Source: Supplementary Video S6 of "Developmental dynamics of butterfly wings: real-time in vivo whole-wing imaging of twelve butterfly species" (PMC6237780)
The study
The authors film whole wings in living pupae of twelve butterfly species with time-lapse photography, to compare how wing tissue and colour patterns develop. In many species a forewing is surgically lifted to expose the wing surfaces; pupae with transparent cuticle can be filmed intact.

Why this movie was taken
It is the long recording of the plain tiger, Danaus chrysippus (Danainae), chosen because its adult wings have distinct black and red (orange) areas that meet at a boundary. One unoperated pupa is filmed in a single view, and the dorsal forewing is seen through the cuticle. These are ordinary colour photographs with no stain or fluorescent marker, so colours are those of the animal itself. Pupae were fixed to a plastic dish with double-sided tape if necessary. One image was taken every minute; the exact start time after pupation is uncertain (the paper gives both within 1 h and within 1 day). No scale bar or clock is given.

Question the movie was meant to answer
How does the appearance of the pupal forewing change over development, and when and where does each colour appear?

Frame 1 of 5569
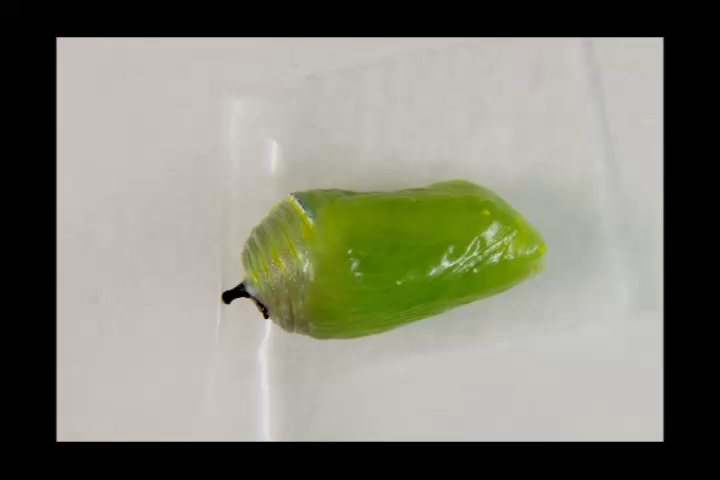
This is an intact plain tiger pupa, in which the larval body is being rebuilt into a butterfly. The cremaster, a dark, hardened stalk, marks the abdominal tip; the head lies at the opposite end, and the forewing faces us beneath the smooth wing case between them. The forewing is a thin sac of two epithelial sheets, dorsal and ventral, with the hindwing beneath it. In other butterflies, haemolymph and tracheae supply this sac through vein spaces, while selected epithelial cells become scale cells, each growing one flattened cuticular scale. Scales generally fill with pigment late: ommochromes usually give nymphalid oranges and melanin gives black. The movie tests when and where each colour appears, and how the boundary between them forms.

The wing is still unpigmented: the wing case is uniformly translucent green, with no orange field, black tip or white spots. That green probably comes from bile pigment and carotenoids in the haemolymph, fat body and cuticle, seen through a clear epithelium. The creased, glossy cuticle over the front of the body and the still-pale abdominal rings suggest a young pupa that is still settling and hardening, though one frame cannot fix its age. The dark-edged ridge across the abdomen is pupal cuticle patterning, separate from the adult wing pattern.

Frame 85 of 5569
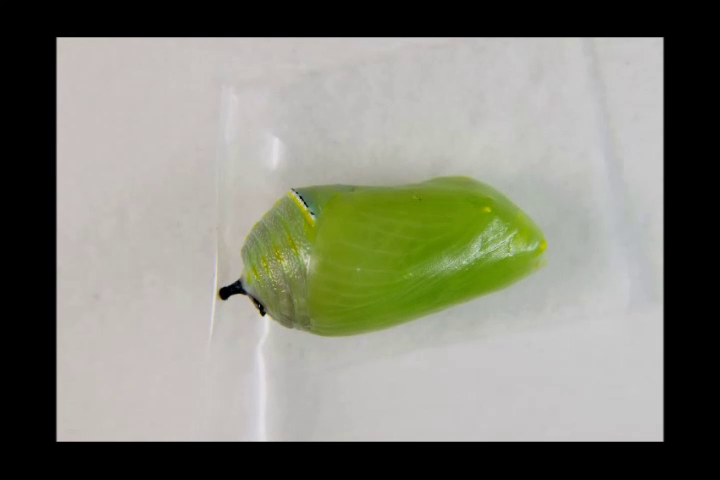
The pupa is finishing its outer casing, while the wing inside becomes readable as an organ. Within roughly the first half hour the wet-looking, creased cuticle over the wing and front of the body smooths and its sharp glints merge into a soft sheen; after that it changes little. Probably the surface is drying and the new cuticle is being stretched taut by haemolymph pressure and stiffened as its proteins cross-link. This strengthens the case for a very young pupa, nearer the 1 h estimate.

Pale lines running along the forewing, faint at first, become clear, and its edge against the abdomen sharpens. They probably mark veins or the haemolymph and tracheal channels between the two epithelial sheets, though softer detail in the first frame exaggerates the gain. The wing looks slightly milkier, perhaps because the epithelium is settling against the cuticle. No scale pigment has appeared, so vein layout is visible well before colour.

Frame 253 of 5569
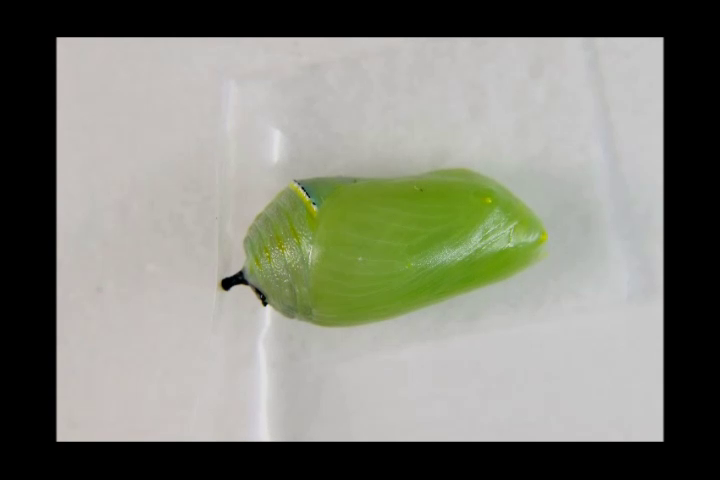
The pupa has passed its quick settling phase and now changes slowly beneath a fixed outer form. Over nearly three hours, the wing case keeps its outline and the abdominal rings stay in place, as expected of a cuticle that is already stiffening. The forewing turns gradually paler and less yellow, the head end leads this change, and the pale vein-like lines near the wing's abdominal edge become a little easier to follow. The surroundings hold their brightness, so exposure does not explain the paling. Probably the wing epithelium and newly deposited cuticle scatter more light, partly veiling the green haemolymph and fat body below.

In other butterflies, epidermal cells at this age are separating from the pupal cuticle and soon begin arranging scale precursors, but these photographs cannot resolve cells. The spots on the case are still yellow rather than mirror-like; in related danaines, metallic gold comes from endocuticle layers laid down after pupation. No orange or black scale pigment has appeared.

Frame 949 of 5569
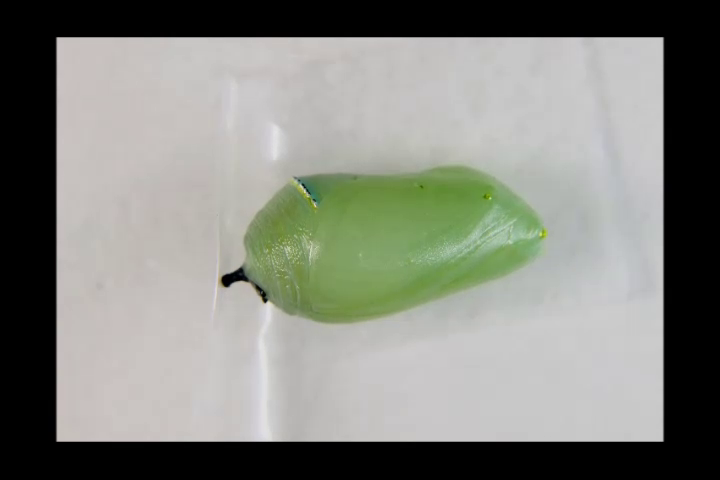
The pupa is veiling its interior: over about 11.6 hours the clear yellow-green case becomes a milky jade. Most of the change comes in the first four to six hours, slightly earlier at the head than over the wing, then it slows. The surroundings keep their tone, so exposure explains little of it. The pale vein-like lines blur and are mostly lost in the same phase. The abdomen's ground colour hardly changes, although its yellow streaks fade steadily, so the veiling is strongest over the head and wing rather than uniform over the body. Probably the epidermis is adding endocuticle: in a pansy butterfly, the wing cuticle and epidermis are thin at 6 h and thick at 12 h [PMC13255644]. Apolysis, loosening fat body or pigment loss could also contribute. The veins need not have disappeared.

A faint curved line emerges in the wing region near the abdominal ridge as the veins blur, perhaps the edge of a wing or a fold beneath the case. The ridge's broad flat yellow band narrows to small bright glints beside its dark marks, which fits the layered endocuticle known to make metallic gold in related danaines, although the layers cannot be seen here. The forewing still shows no orange or black, so this change comes before visible scale pigmentation.

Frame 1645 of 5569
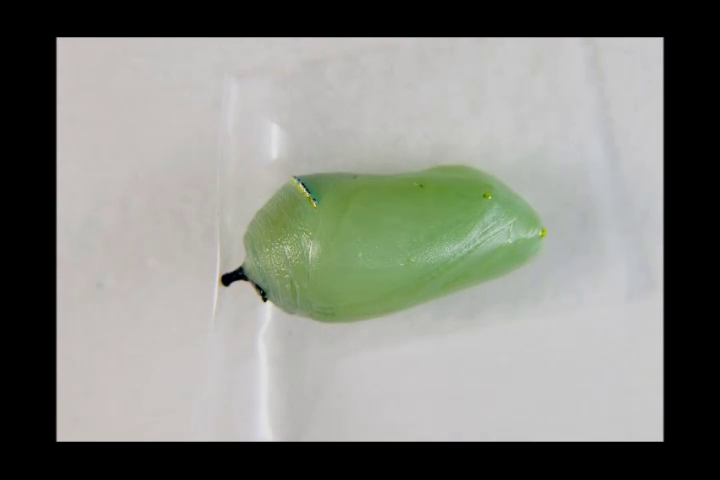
The pupa has entered a quiet phase outwardly: over another 11.6 hours it keeps its outline and its green cools only slightly toward a more even jade. The rapid veiling seen earlier has nearly levelled off, as expected if the epidermis has laid down most of the cuticle it is adding, though that cause remains a guess. The faint curved line in the wing region near the abdominal ridge keeps both its place and its contrast throughout. It is probably a wing margin or fold under the case, so some internal structure still shows through, but it gives no sign of growth.

The forewing has no orange, black or white areas about 27 hours into the recording. That does not mean the wing is idle: in other butterflies, scale and socket cells form and begin differentiating, and colour-pattern genes define future fields, well before pigment is made. Any such work here is invisible without markers.

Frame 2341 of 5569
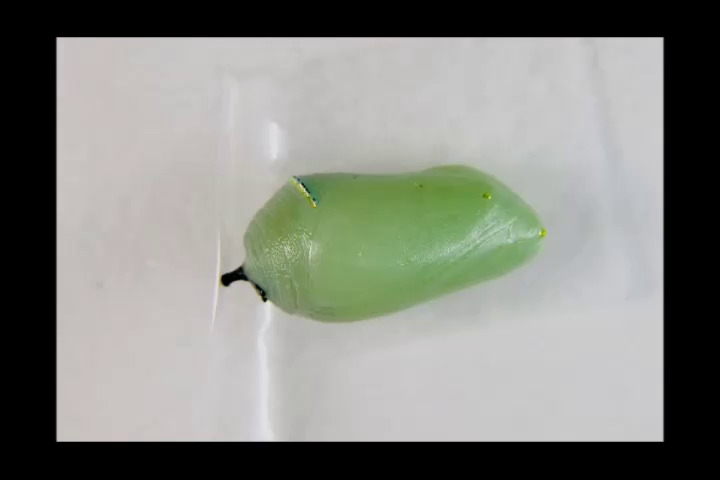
The pupa stays outwardly quiet for another 11.6 hours, holding its outline, abdominal rings and gold-and-black ridge steady while the green changes only marginally. One internal change is abrupt: the faint curved line in the wing region near the ridge, fixed in place for many hours, disappears within about the first two hours. As it goes, the darker zone beside it draws back toward the abdominal edge. Something beneath the case has probably shifted or evened out, for example a wing edge retracting, the epithelium separating from the case, or fat body moving. In a lycaenid butterfly, the pupal wing margin is actively remodelled while the wing is still translucent [PMC8320941]; a similar adjustment is possible here, but the photographs cannot tell these causes apart.

At about 39 hours of recording, the forewing still has no orange, black or white fields. In other butterflies, scale cells at a comparable stage extend flattened projections shaped by actin bundles and begin secreting cuticle, well before pigment fills them. Similar work is likely here, hidden because young scales are colourless.

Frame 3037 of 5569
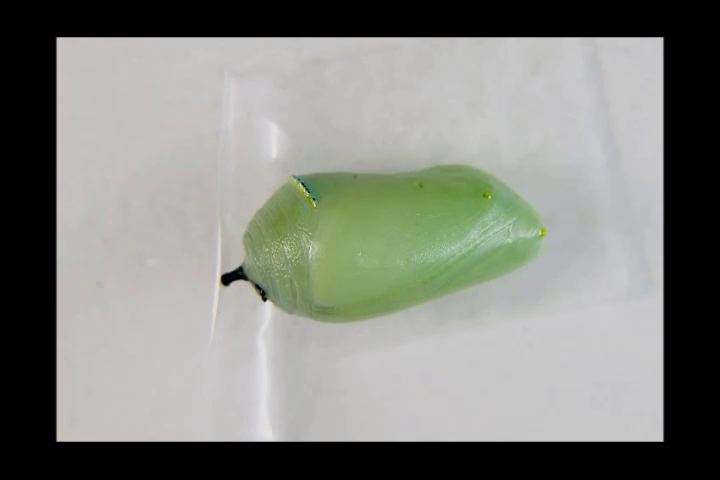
The forewing is beginning to stand out as a tissue of its own, ending the even jade of the quiet phase. Over 11.6 hours its rear part, next to the abdomen, turns a paler, creamier yellow-green. The change builds gradually and is clearest in the second half, while the abdominal rings stay darker and greener. This paling is confined mainly to the wing, unlike the early body-wide veiling, so whole-case thickening or exposure explains it less well.

Probably the wing sheets are scattering more light and masking the green beneath. In other butterflies, growing scales lay down cuticle and become pale and opaque before they fill with pigment, making them a plausible source. Epithelial folding, or fat body and fluid shifting under the wing, could also contribute. The pale field has a soft edge near the abdomen, perhaps the developing adult wing margin inside the case.

At about 51 hours of recording, there is still no orange or black: the wing is becoming visible before its colour pattern.

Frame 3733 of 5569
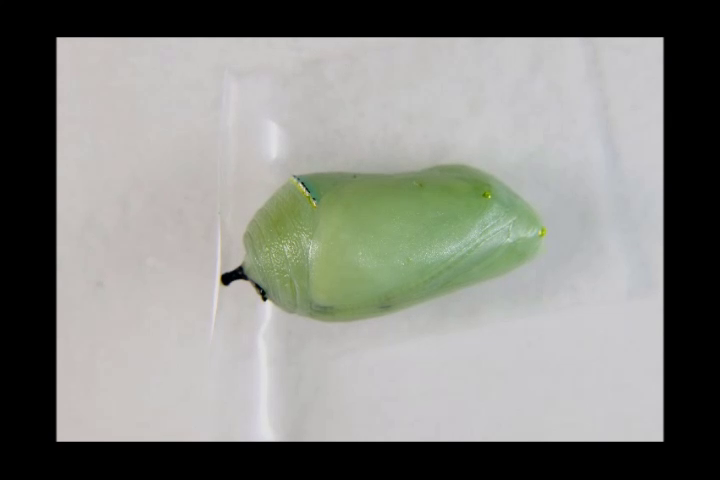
The forewing's colour pattern begins to show, first as faint pale elements, while the wing's opacity spreads forward. Over 11.6 hours the green in the middle of the wing dulls toward a greyer, milkier tone, so the creamy rear zone stands out less sharply from it. From about midway, an oblique band and then small spots in the outer wing become slightly lighter than the tissue around them. Their places match the adult's white subapical band and spots. In a pansy butterfly, the wing turns grey-white as scales grow [PMC3931798], so scales of different fates are probably starting to scatter light differently here. The abdomen stays distinct, and the surroundings hold their brightness, which again favours a change within the wing.

A small dark patch appears along the ventral edge, builds over about two hours, then goes on darkening slowly in place; a mark nearer the wing tip, faint before, darkens too. The ventral edge is where antennae, legs and proboscis lie, so these marks are probably early pigment on one of them, though a fold or gap seen through the case is not excluded.

At about 62 hours of recording, the forewing has no orange or black fields, so the pale elements come first.

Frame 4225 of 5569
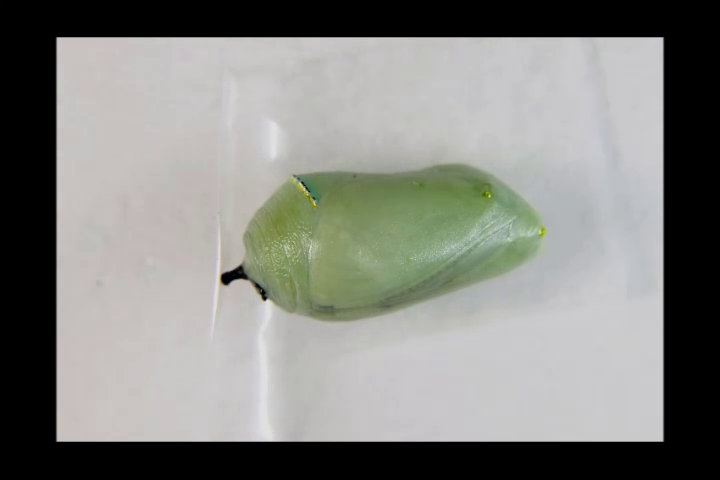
The adult body is now starting to colour, and its ventral appendages lead the wing in dark pigment. Over about 8 hours, faint grey lines along the forewing's front edge lengthen and darken into several parallel streaks running from the head toward the ventral side. Antennae, legs and proboscis lie there in butterfly pupae, so adult cuticle on one or more of them is probably tanning and melanizing, though a darkening front wing edge could contribute. The streaks build gradually and stay in place, unlike a passing shadow, and they run through the earlier dark ventral patch, supporting it as early appendage pigment.

The forewing becomes duller and more olive, and the pale subapical band and outer spots grow clearer within it, with faint darker streaks between the veins of the wing tip. The pale elements themselves do not brighten; they simply dull less than the wing around them. Future black areas may therefore already be changing, through early pigment or loss of scatter, before any black is obvious. The surroundings hold their brightness, so the dulling belongs to the animal. At about 70 hours of recording, there is still no distinct orange or black wing field.

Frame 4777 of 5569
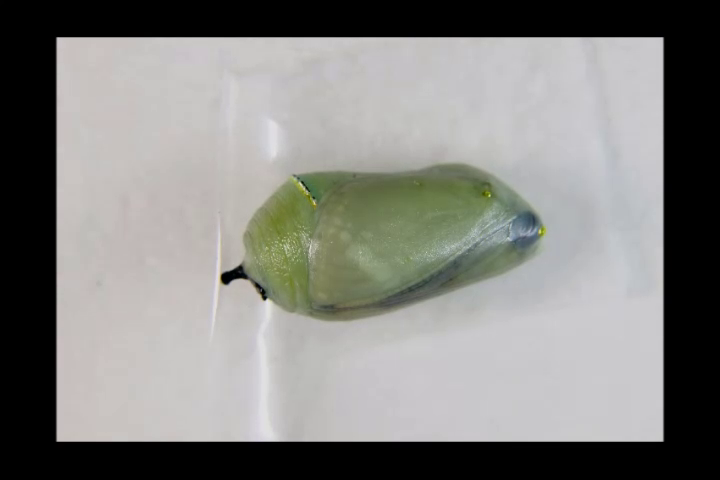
The forewing's pale pattern elements are sharpening, still ahead of any orange or black field. Over about 9 hours, the row of small round spots and the larger oblique patch in its outer part become well defined while the surrounding wing dulls to olive-brown. Their arrangement matches the adult's white spots and subapical band. The patch itself loses little brightness, whereas the tissue around it darkens several times more, so most of the new contrast comes from the neighbours. In other butterflies, white scales mature and scatter light before black scales melanize; the same sequence may operate here, but early dulling of the future black scales would outline white elements equally well.

The head now colours fastest. A sharply bounded region near its tip is pale for the first half, greys faintly, then turns slate-dark within about 3 hours, probably from eye pigment or melanizing head cuticle. The appendage streaks darken together into a stronger band. Such local changes suggest tissues pigment on separate schedules. At about 80 hours, the wing still lacks distinct orange and black fields.

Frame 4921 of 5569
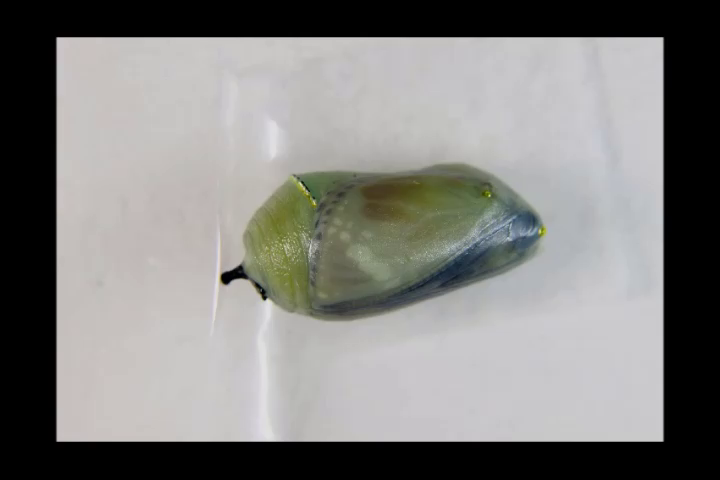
The forewing is now switching on its coloured pigments, in two separate places within about 2.4 hours. A brownish tint near its inner (rear) edge, barely visible at first, becomes a rusty patch mostly in the last hour. This is probably ommochrome filling scales of the future orange field. The patch is strongest on its outer side and fades toward the hinge, so the field does not colour evenly. Its outer edge is fairly sharp and may foreshadow the orange-black boundary, although the tissue beyond it is still grey-olive.

Along the outer margin, small dark dashes emerge over the same period and are distinct by the end, probably the first melanized scales of the black border. Their onset overlaps too closely with the orange to rank the two. The white spots and subapical band stand out more because the wing around them darkens, so the white elements are outlined before orange and black fill in. The band of appendages darkens to slate, still ahead of the wing. At about 82 hours, the broad tip is not yet black, but it is greying in faint streaks between its veins, so its scales have probably begun to melanize too.

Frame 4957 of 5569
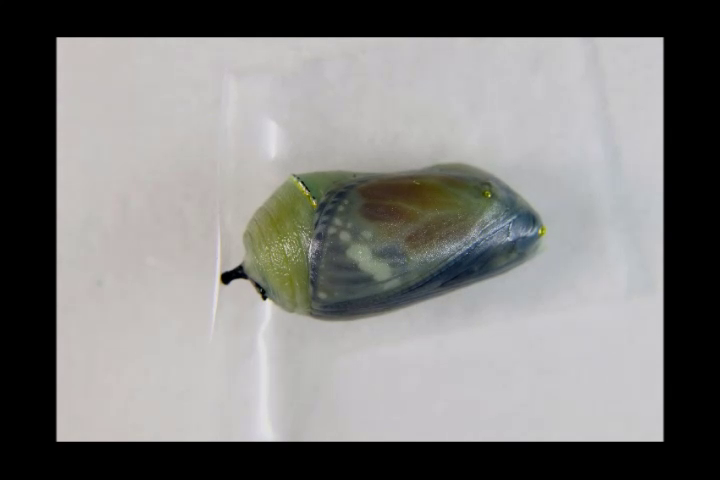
The forewing is now filling its pattern field by field, quickly: within 36 minutes both orange and black spread through areas that were plain grey-olive. The rusty patch by the inner edge deepens and extends toward the hinge, and a second one builds steadily mid-wing, probably in the discal cell. Pale lines, almost certainly veins, separate these patches, so scales probably accumulate ommochrome on a schedule set partly by wing compartment.

Black follows in the second half. A slate patch appears between the subapical band and the mid-wing orange, the tip's faint streaks between veins darken much faster, and the marginal dashes deepen and begin to merge, as expected if melanin is forming in scales. Mid-wing orange clearly precedes its neighbouring black, although the margin blackened earlier, so timing is local. White elements hold their shape and stand out as their surroundings darken. Beyond the inner orange, a grey-olive gap remains, so the boundary is not yet closed there.

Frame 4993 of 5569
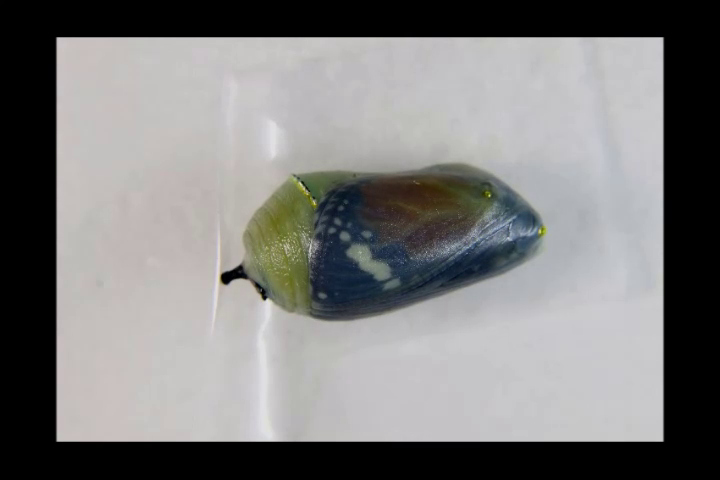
The forewing is now melanizing its black field almost as one unit, closing the orange-black boundary within 36 minutes. The tip first darkens most between its veins, then the streaks merge into a nearly even slate-blue, with the fastest change in the middle of the interval. The grey-olive gap beyond the inner orange fills over the same period, up to the orange edge seen earlier, so that edge did foreshadow the boundary. The gap darkens broadly in place, which fits scale cells already assigned to black better than pigment spreading out from the margin. Probably laccase and related enzymes are converting precursors to melanin in scale cuticle that is already built.

Orange scales keep filling: the inner and mid-wing patches deepen and nearly join, while the hinge stays greenish. White spots and the subapical band stay pale with crisp edges, so their scales are excluded from melanization. The abdomen remains green, confirming a wing-specific change.

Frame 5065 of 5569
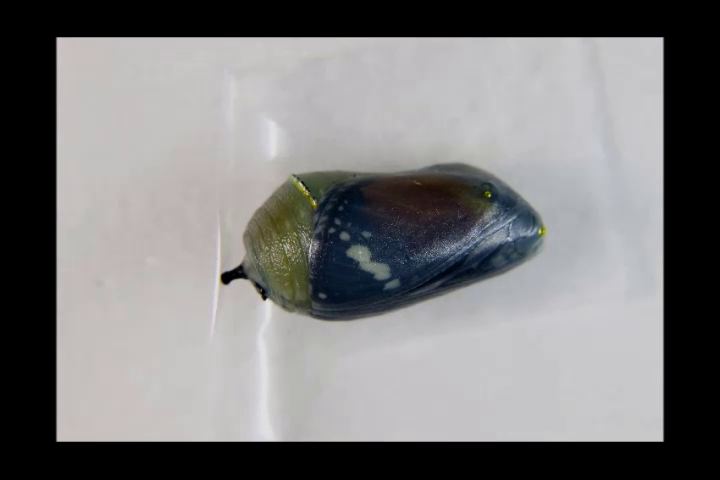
The forewing is now consolidating its pattern: over 72 minutes existing fields deepen, and no new one appears. The black field darkens from slate to a nearly uniform blue-black, mostly in the first half, as expected if melanin formation in already assigned scales is nearing completion. White spots and the subapical band stay pale and in place, so their scales still escape melanization.

The orange field also darkens, from rust to deep mahogany. Its pale veins and greenish hinge fade, and its edge with the black becomes less conspicuous. More ommochrome probably contributes, but this darkening need not mean that orange scales are making melanin: pigment in the underlying hindwing or thorax could absorb light that once scattered back through the wing.

The abdomen, green until now, gradually turns olive-brown, especially along its rings toward the back. Adult abdominal cuticle and scales are probably beginning to pigment beneath the pupal case, behind the wing in schedule.

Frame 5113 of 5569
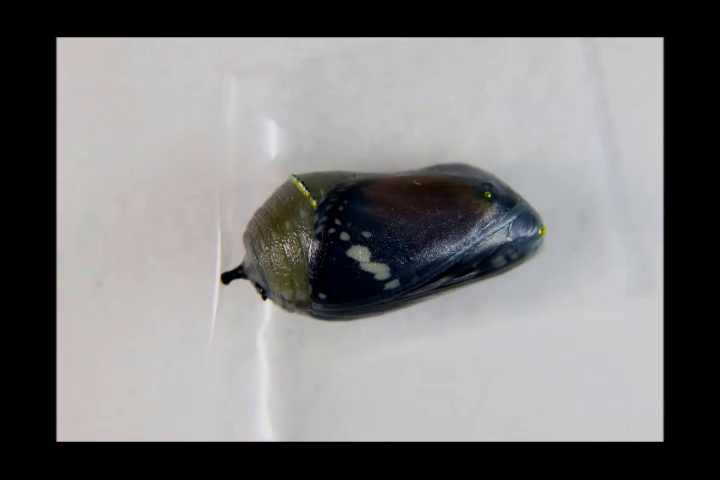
The forewing's black field darkens in a second step after a pause. For about the first 20 minutes its blue-black tone barely changes; over the next half hour it deepens quickly to almost neutral black, within an already closed pattern. The lost blue was probably light scattered by scales and whatever lies over them. More melanin could absorb that light, but clearing of a hazy layer of fluid, scale or case would also remove it. The head, appendages and abdomen darken in the same minutes, which a shared layer might explain, although each may be pigmenting on its own. Small spots along the outer margin become easier to pick out, while the subapical band keeps its shape and nearly all its brightness, so white scales remain protected from melanin.

The orange field changes less, staying a dark maroon whose border with black remains soft through the case. Along the ventral side, the appendage band turns from slate to black with pale stretches between, suggesting that adult appendage cuticle or scales are also patterned. The abdomen browns further, most clearly on its dorsal side, while its ventral part stays greener, so it is still pigmenting behind the wing.

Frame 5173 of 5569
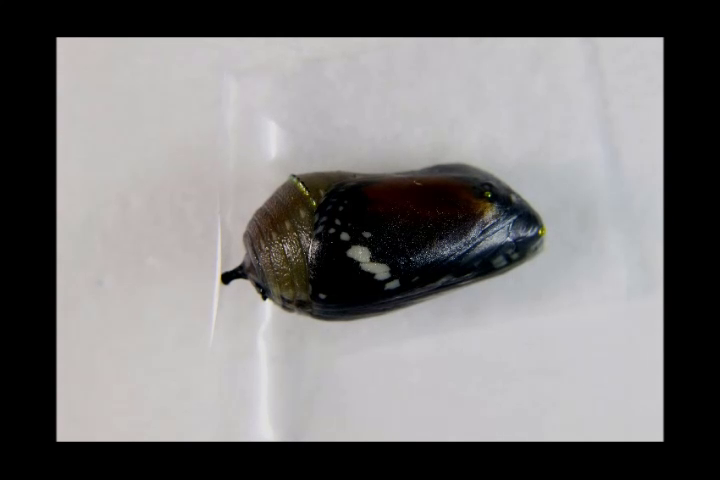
The forewing's black field now returns almost no light: it loses its last blue within about 20 minutes. After that most of it sits at the darkest value the recording can show, so its steadiness cannot tell whether melanin is still being added. White spots and the subapical band keep their edges and brightness throughout, so their scales still resist melanization.

The loss of blue and green light that darkened the outer wing now passes through the orange field and then reaches the hinge. Orange shifts from purplish maroon to a very dark red-brown and separates better from the black, while near the hinge, where the wing had stayed greenish, an amber patch remains. Red light hardly rises in either place, so these colours appear mainly because blue and green are removed. Ommochrome absorbs those wavelengths and could be filling basal scales last; a hazy layer clearing from wing tip to hinge would look the same.

The head and thorax also darken further, leaving small pale spots that fit the white-spotted adult danaine body. The abdomen browns and greys further, dorsal side first, still behind the wing at about 86 hours.

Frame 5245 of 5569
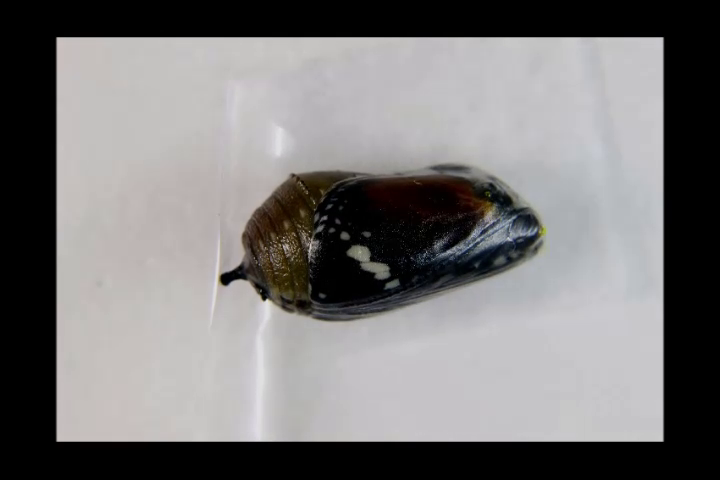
The pupa is moving from pigmenting its adult to freeing it from the case. A silvery, translucent rim appears along the dorsal head and thorax within the first half of these 72 minutes, creeps backward, then in the last 12 minutes spreads along the forewing edges and ventral side. Probably the adult has resorbed moulting fluid and air is entering the gap beneath the now thin pupal cuticle, scattering light; the animal shrinking or shifting inside could help open it. At the same time, the forewing near its hinge gains sharper folds and orange streaks, suggesting that the wing is loosening from the case.

The abdominal ridge gradually loses its gold, and the thoracic spot dims. In related danaines this gold needs intact, hydrated endocuticle layers, so digestion or drying of that cuticle is likely.

The wing pattern itself barely changes, while the abdomen turns a warmer brown. No splitting of the case is visible at about 87 hours.

